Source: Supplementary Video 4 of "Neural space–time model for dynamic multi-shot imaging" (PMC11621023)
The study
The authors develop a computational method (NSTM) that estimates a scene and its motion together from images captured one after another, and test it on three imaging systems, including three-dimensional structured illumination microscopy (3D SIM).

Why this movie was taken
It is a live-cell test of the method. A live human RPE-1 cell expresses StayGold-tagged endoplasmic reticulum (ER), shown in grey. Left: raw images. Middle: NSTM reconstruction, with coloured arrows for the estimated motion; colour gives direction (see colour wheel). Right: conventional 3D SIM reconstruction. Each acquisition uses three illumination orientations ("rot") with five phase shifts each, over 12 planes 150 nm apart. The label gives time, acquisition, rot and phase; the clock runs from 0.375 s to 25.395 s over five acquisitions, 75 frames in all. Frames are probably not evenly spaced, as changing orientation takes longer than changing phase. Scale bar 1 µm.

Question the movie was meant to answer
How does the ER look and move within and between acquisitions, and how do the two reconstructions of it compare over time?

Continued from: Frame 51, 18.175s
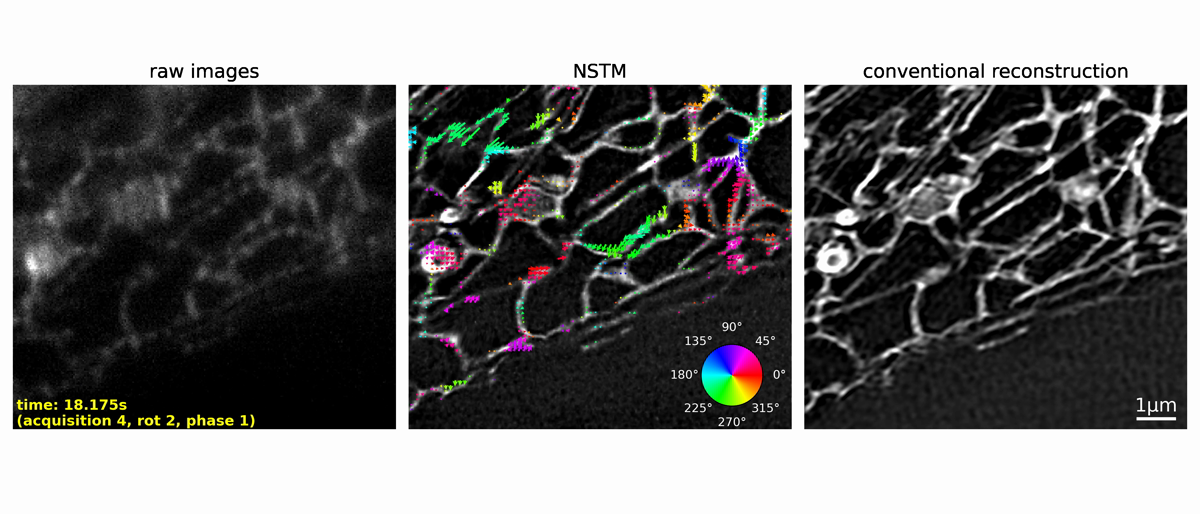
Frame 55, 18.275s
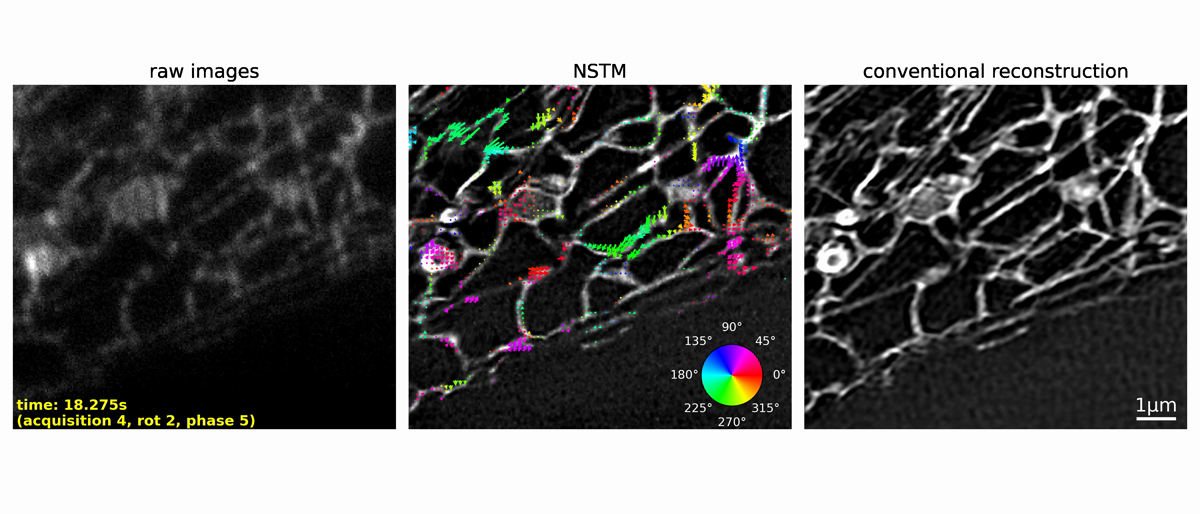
The ER is nearly motionless over this 0.1 s, with its polygons and junctions intact. At the rate the small patch slid over the last gap, it would travel only about 20 nm now, too little to resolve.

The bend itself holds: the tubule between the small patch and the margin stays curved by 0.1 µm or slightly more in every raw exposure and in NSTM, while the apparent brightness along it varies with the illumination phase. This supports a real change of shape that lasts at least this long, but doesn't show whether tension, crowding, a microtubule attachment or slow thermal bending holds it.

NSTM keeps the same headings, with fewer arrows on the deeper patch. A similar thinning occurred during the last second orientation, so I don't read it as a biological slowdown. Conventional SIM is unchanged and draws the same curve.

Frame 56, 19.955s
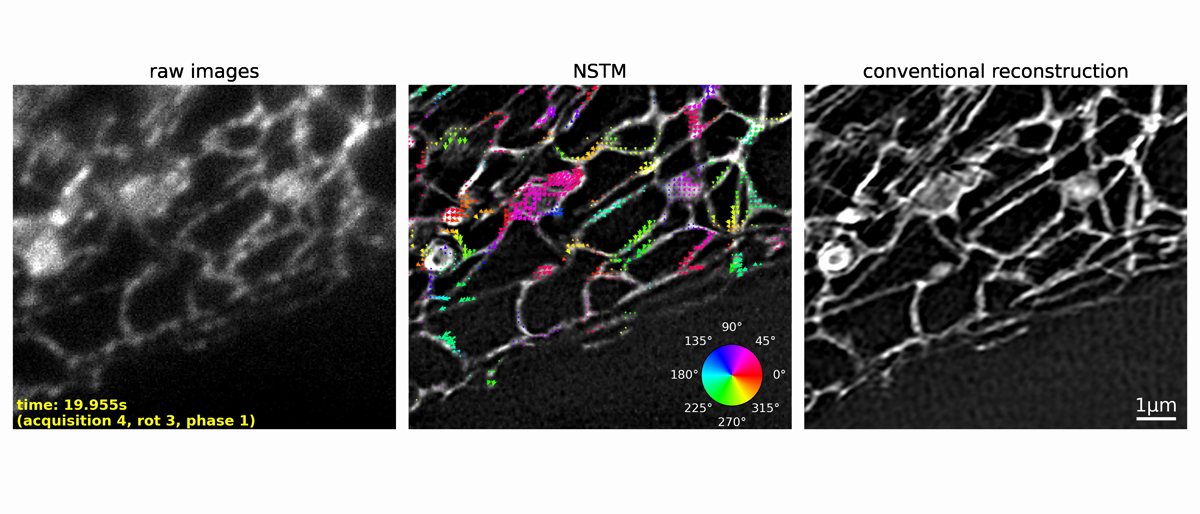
The compact body beside the deeper patch starts to move, while the ER holds the bend it formed earlier and keeps most of its polygons and junctions. After lying still for almost 18 s, the body shifts about 0.3 µm toward the upper right across this 1.7 s gap, and the deeper patch follows by only about 0.1 µm, so the pair looks stretched that way. A motor or a moving organelle may be pulling the body, with the patch drawn behind it through shared membrane; neither is labelled.

The bowed tubule stays attached at both ends and its curve is unchanged, while the small patch at its inner end slides roughly 0.15 µm further right. A persistent curve fits a flexible tubule held by its junctions better than brief thermal flicker.

The second patch moves up by about 0.1 µm. NSTM assigns strong upper-rightward motion to the deeper patch and compact body, in agreement with the raw images. The ring stays in place. At the base of the parallel tubules a small polygon with new corners is now clear.

Conventional SIM also draws the bow, but spreads the compact body into streaks, probably because it combines exposures taken while the body moved.

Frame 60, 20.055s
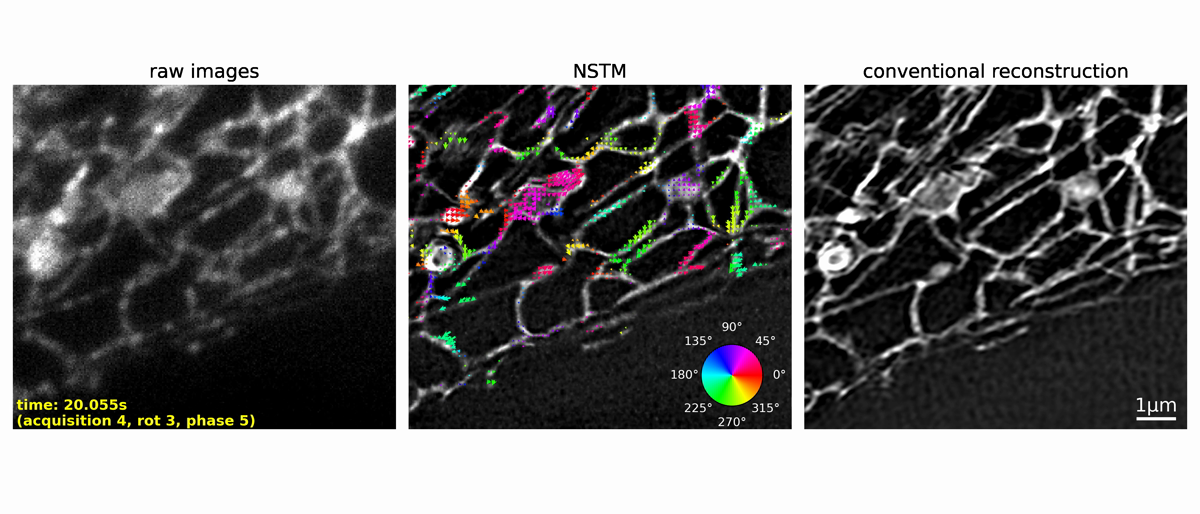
The ER is effectively still over this 0.1 s, with its polygons and junctions intact. At the rate the small patch moved during the last gap, it would advance only about 10 nm, too little to resolve.

The bowed tubule stays attached at both ends and keeps its leftward curve through all five raw exposures. The bend has therefore been seen under two illumination orientations over about 1.9 s, so the pattern is unlikely to create it. A curve that lasts this long is more than fast flicker, but a held load and slow thermal bending are both still possible.

The deeper patch looks drawn out toward the upper right in several raw exposures, which modestly supports the stretched shape in NSTM. Its fill and bright spots change with phase, so I don't read them as membrane or protein redistributing. NSTM keeps the same headings, and conventional SIM is unchanged.

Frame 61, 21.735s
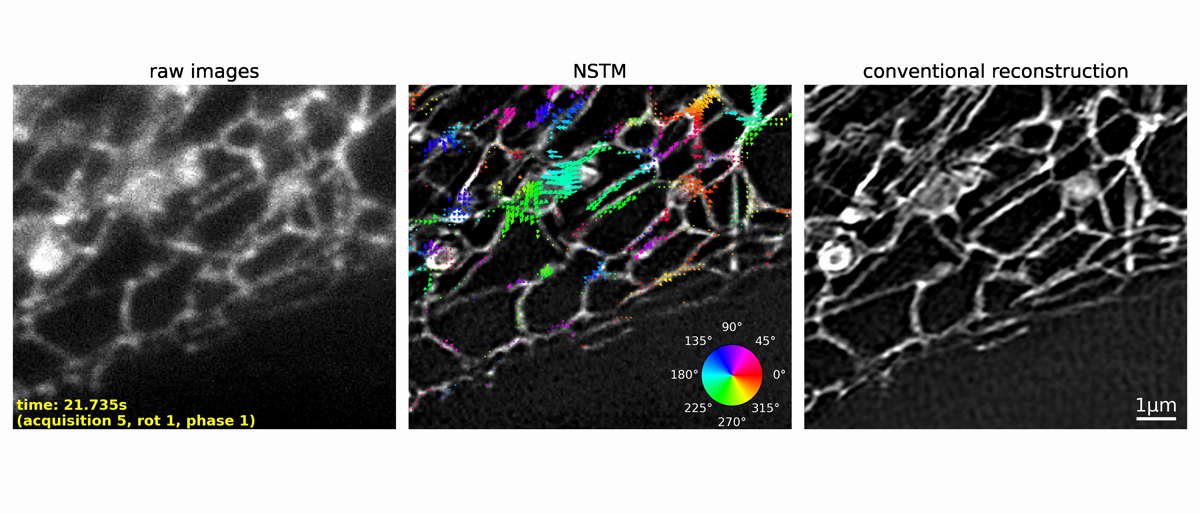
The compact body runs outward during this roughly 1.7 s gap, the fastest movement yet in the deeper ER. It travels about 0.55 µm further toward the right and slightly up, and now stands out in the raw images as a bright rounded lobe clear of the deeper patch, which itself shifts up by only about 0.1 µm. At about 0.3 µm per second, one body moving while its neighbour nearly stays suggests a pull on the body alone, by a motor or as part of a moving organelle, rather than a sheet being stretched as a whole. New illumination may exaggerate its brightness but not its position.

The bowed tubule keeps its curve, attached at both ends, so whatever holds it has not let go. The small patch beside it moves less than 0.1 µm.

NSTM's arrows point left and down-left over the deeper region, opposite to the raw displacement since the last orientation. As at the start of earlier acquisitions, they probably describe motion fitted within the new one, so they do not show that the pull reversed during this gap. Conventional SIM still draws the moving body as streaks.

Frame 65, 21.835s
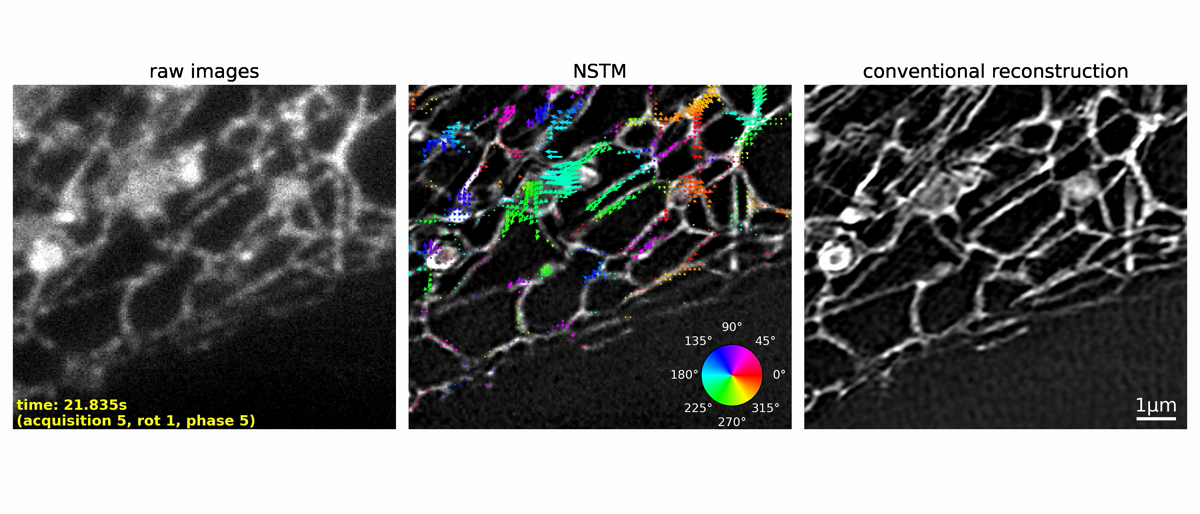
The ER is effectively still over this 0.1 s, with its polygons and junctions intact. Even at the rate the compact body ran during the last gap, it would travel only about 30 nm, too little to resolve. The stillness therefore cannot show whether its run has ended; NSTM merely keeps its left and down-left heading.

The compact lobe beyond the patch's upper-right end persists in the same place through all five raw exposures while its brightness flickers. It is therefore probably the same compact body displaced outward, as a knot of membrane or ER wrapped around an organelle, rather than an effect of one phase, although all five share one orientation.

The tubule near the margin stays attached at both ends and keeps its leftward bow of about 0.1 µm in every exposure, with only its brightness pattern changing. Whatever bends it is still acting. Conventional SIM is unchanged.

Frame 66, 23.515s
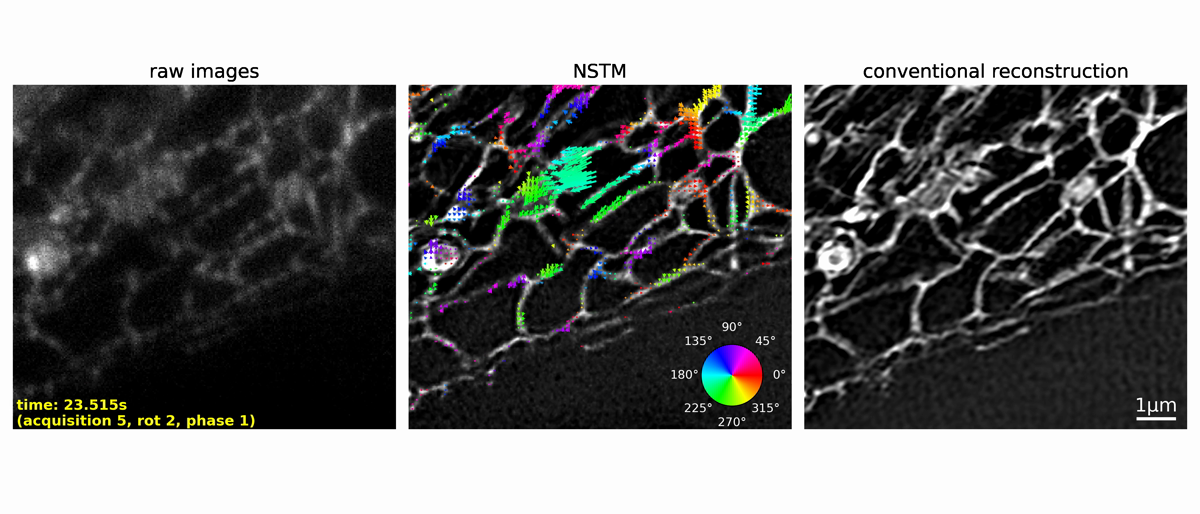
Two bodies in the ER are carried backward across this 1.7 s gap. The compact body returns toward the deeper patch, about 0.6 µm to the left, and the patch itself shifts down by about 0.2 µm. NSTM gives both dense motion to the left and down-left, and its arrows match the raw images; they nearly repeat those at 21.735 s, so both sets report this one retreat. Elastic recoil after a load released is likely, but an opposing motor pull or a returning organelle would look similar.

At the same time the small patch near the margin slides down-left along its tubule by more than 0.6 µm and now sits on the three-way junction at the top of the bowed tubule. At about 0.35 µm per second, this fits a body carried along the tubule, or along a microtubule beside it, better than swaying of the tubule, which stays attached and keeps its bow.

Conventional SIM shows the cost of combining these exposures: it draws the deeper patch's outer end as streaks and the small patch twice, faintly on its old side and again past the junction. NSTM also leaves motion on both sides of the junction, so it does not follow this slide cleanly.

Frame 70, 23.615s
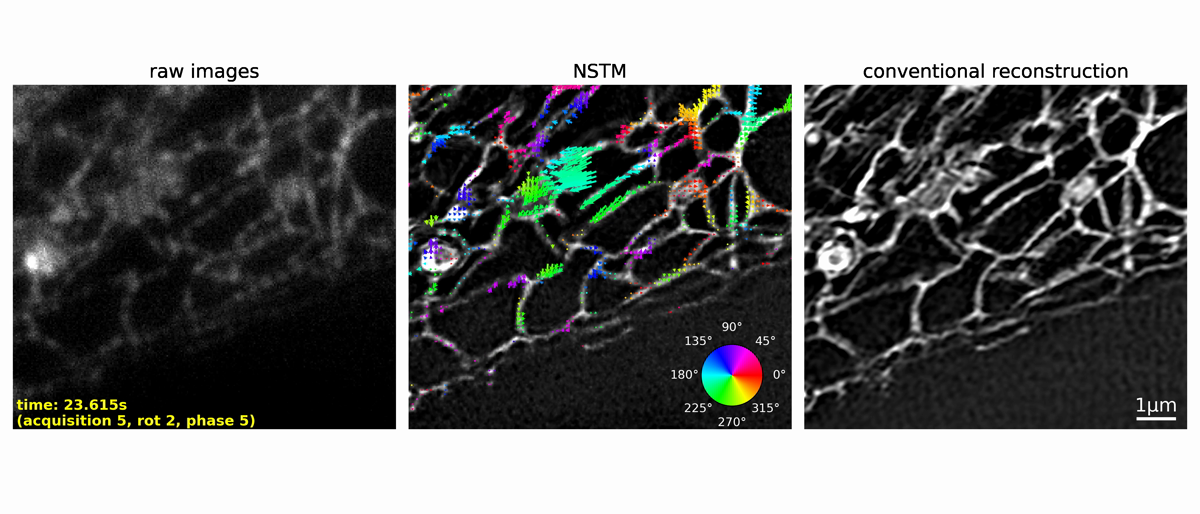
The ER is effectively still over this 0.1 s, with its polygons, junctions and parallel tubules intact. Even the compact body, which retreated about 0.6 µm in the last gap, would move only about 35 nm now, too little to resolve, so the stillness doesn't mean recoil has stopped.

The exposures do firm up the retreat. The compact body stays in nearly the same place through the phases, now adjoining the deeper patch and poorly separated from it in this dim orientation. The patch's changing brightness and texture follow the pattern and don't show membrane flow.

The small patch sits on the three-way junction in all five exposures, so its slide is not an effect of one phase. The tubule below it stays attached at both ends and keeps its leftward bow, with no sign that its load has eased. NSTM keeps its headings, including leftward for the deeper patch, and conventional SIM still draws that patch as streaks.

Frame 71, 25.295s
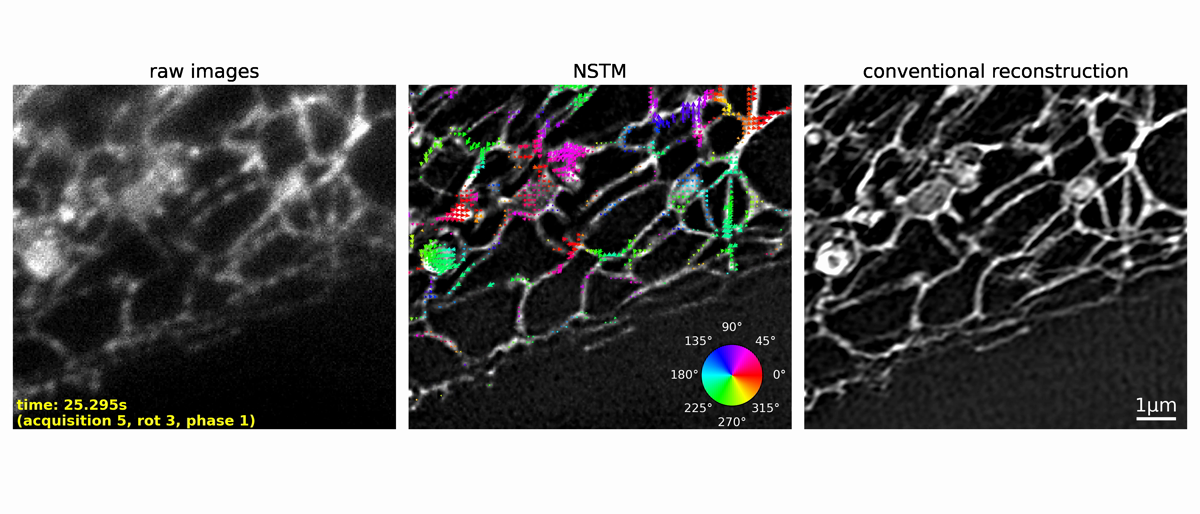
The small patch near the margin continues past the three-way junction. Over this 1.7 s gap it moves roughly 0.25 µm further left and now lies on the opposite tubule, leaving the tubule it came from thin and even. Passing a junction in one direction over two gaps argues for carriage along a track, or for a membrane domain travelling within the ER, rather than for a junction swaying.

The deeper ER is pushed or pulled outward again instead of finishing its recoil. The compact body moves about 0.15 µm up and right and the patch by less than 0.1 µm, and NSTM turns both that way. Back-and-forth active forces or a jostling organelle fit at least as well as recoil.

The bowed tubule relaxes slightly for the first time: its marginal end shifts about 0.13 µm left beneath its middle, so the curve near the margin lessens, though its middle still bows by about 0.1 µm.

Elsewhere, tubules marginward of the second patch move down-left by about 0.1 µm; NSTM's down-left heading for the ring corresponds to little displacement. Conventional SIM replaces the deeper streaks with two rounded bodies and shows the small patch only on its new side.

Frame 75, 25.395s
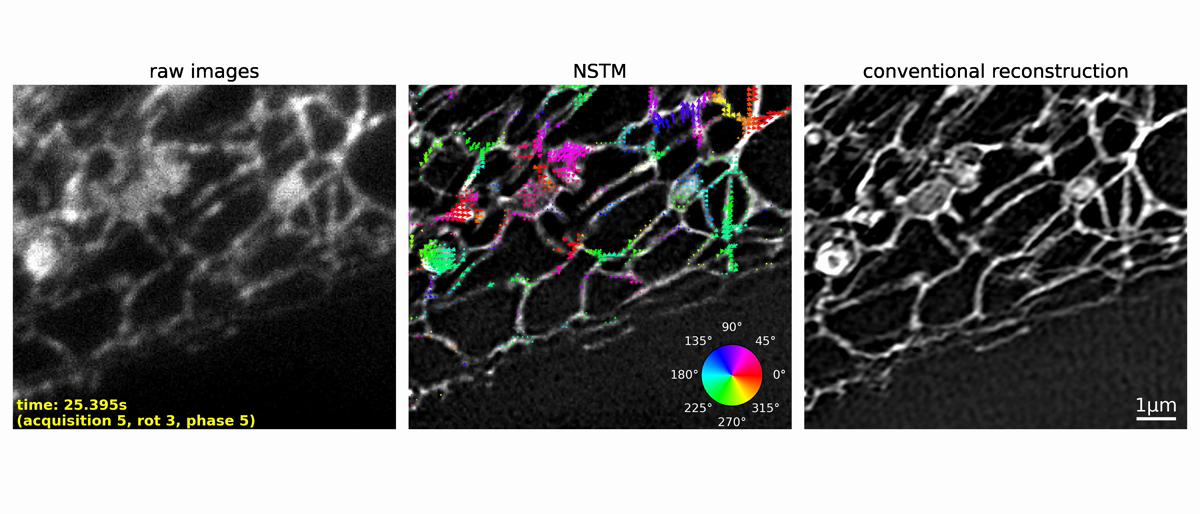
The ER is effectively still over this last 0.1 s, with its polygons and junctions intact. At the rate the compact body moved during the last gap, it would advance only about 10 nm, too little to resolve, so stillness doesn't mean the forces have stopped. NSTM keeps nearly the same headings.

The deeper patch appears as two adjoining bodies in several raw exposures, the smaller at its upper-right end, matching conventional SIM. The smaller one is the compact body, back against the patch after its excursion; it may be a membrane fold or ER around an organelle. The small patch stays just past its junction in the exposures, on the deeper side.

The bowed tubule stays attached, and a leftward bow of about 0.1 µm remains in every exposure, so its slight easing is partial.

Across the movie, the ER sways locally, carries small bodies over distances near 1 µm and rearranges some polygons within seconds. NSTM follows much of this, corroborated by the raw images. Conventional SIM shows the larger displacements and the bow too, but with smaller steps, and it streaks or doubles what moves fast.

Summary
The ER is a continuous membrane network that local forces keep deforming. From other work, most established tubules fluctuate thermally and some are driven by motors or organelles [PMC8355327]; none of these forces is labelled here. The network barely moves within each 0.1 s set of phases but shifts across the roughly 1.7 s gaps between orientations, probably mostly spent imaging the other planes. From 0.375 to 7.5 s the deeper patch travels nearly 1 µm toward the upper right, then stalls against a stationary compact body. That body runs outward by about 0.8 µm between 18.275 and 21.735 s, returns about 0.6 µm by 23.515 s and edges out again. A small patch near the margin wavers, then slides about 0.9 µm through a three-way junction between 21.8 and 25.3 s. The tubule below it bows by about 0.1 µm, reaching its full curve by 18.175 s, and keeps most of it.

The network also rearranges. A tubule about 1.9 µm long under the deeper patch disappears between 0.475 and 2.155 s, and a link between parallel tubules slides from 12.9 s, reshaping their polygons by 19.955 s. Breakage, sliding, fusion and loss of focus cannot be separated here.

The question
The movie answers this largely. The ER appears as linked tubules and small bodies, nearly still within 0.1 s and moving unevenly over seconds. NSTM's arrows at the second and third orientations agree with raw displacement over the preceding gap. At the first orientation of acquisitions 2–5 they instead match the coming gap and nearly repeat at the second orientation, so motion between acquisitions must be read from the images. The ring is an exception: its arrows recur with orientation, but raw images show little motion. Conventional SIM does update, at every orientation from 3.935 s, one orientation's detail at a time, apparently combining each orientation with its neighbours in time. It shows the patch's travel and the bow about as well as NSTM. It damps quick reversals, draws the lost tubule at 2.155 s when raw images no longer show it, streaks the compact body at 19.955–23.615 s and doubles the small patch at 23.515 s. Without ground truth, NSTM's finest motions remain unproven, and it too handles the small patch's slide poorly.

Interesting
1. The deeper patch closes on the compact body, from about 1.8 µm between centres at 0.375 s to adjoining it by about 9 s. The body then moves out and back while the patch shifts no more than about 0.2 µm per gap. ER-wrapped organelles may be making contact and pulling on each other. I am fairly sure of the movements, but not of what the bodies are. Mitochondrial, endosomal and lipid-droplet markers would identify them; nocodazole would test for microtubule transport.

2. The small patch, present from the start beside the bowed tubule's inner junction, crosses that junction at about 0.35 µm per second and then more slowly. It could be a small organelle wrapped in ER or a membrane domain moving within it. I am confident of the crossing, which raw and conventional images both show. Sheet, curvature and organelle markers with labelled microtubules, imaged in faster volumes, would test this.

3. The presumed organelle ring stays within about 0.2 µm while the patch nearby moves nearly 1 µm, the tubule below shifts left by about 0.8 µm between 7.5 and 12.8 s, and a bright body arrives above it by 9.275 s. The ring may be anchored. I am confident of the contrast, but not of anchoring. Co-imaging microtubules and organelles, then cutting nearby tubules by laser, would test it.

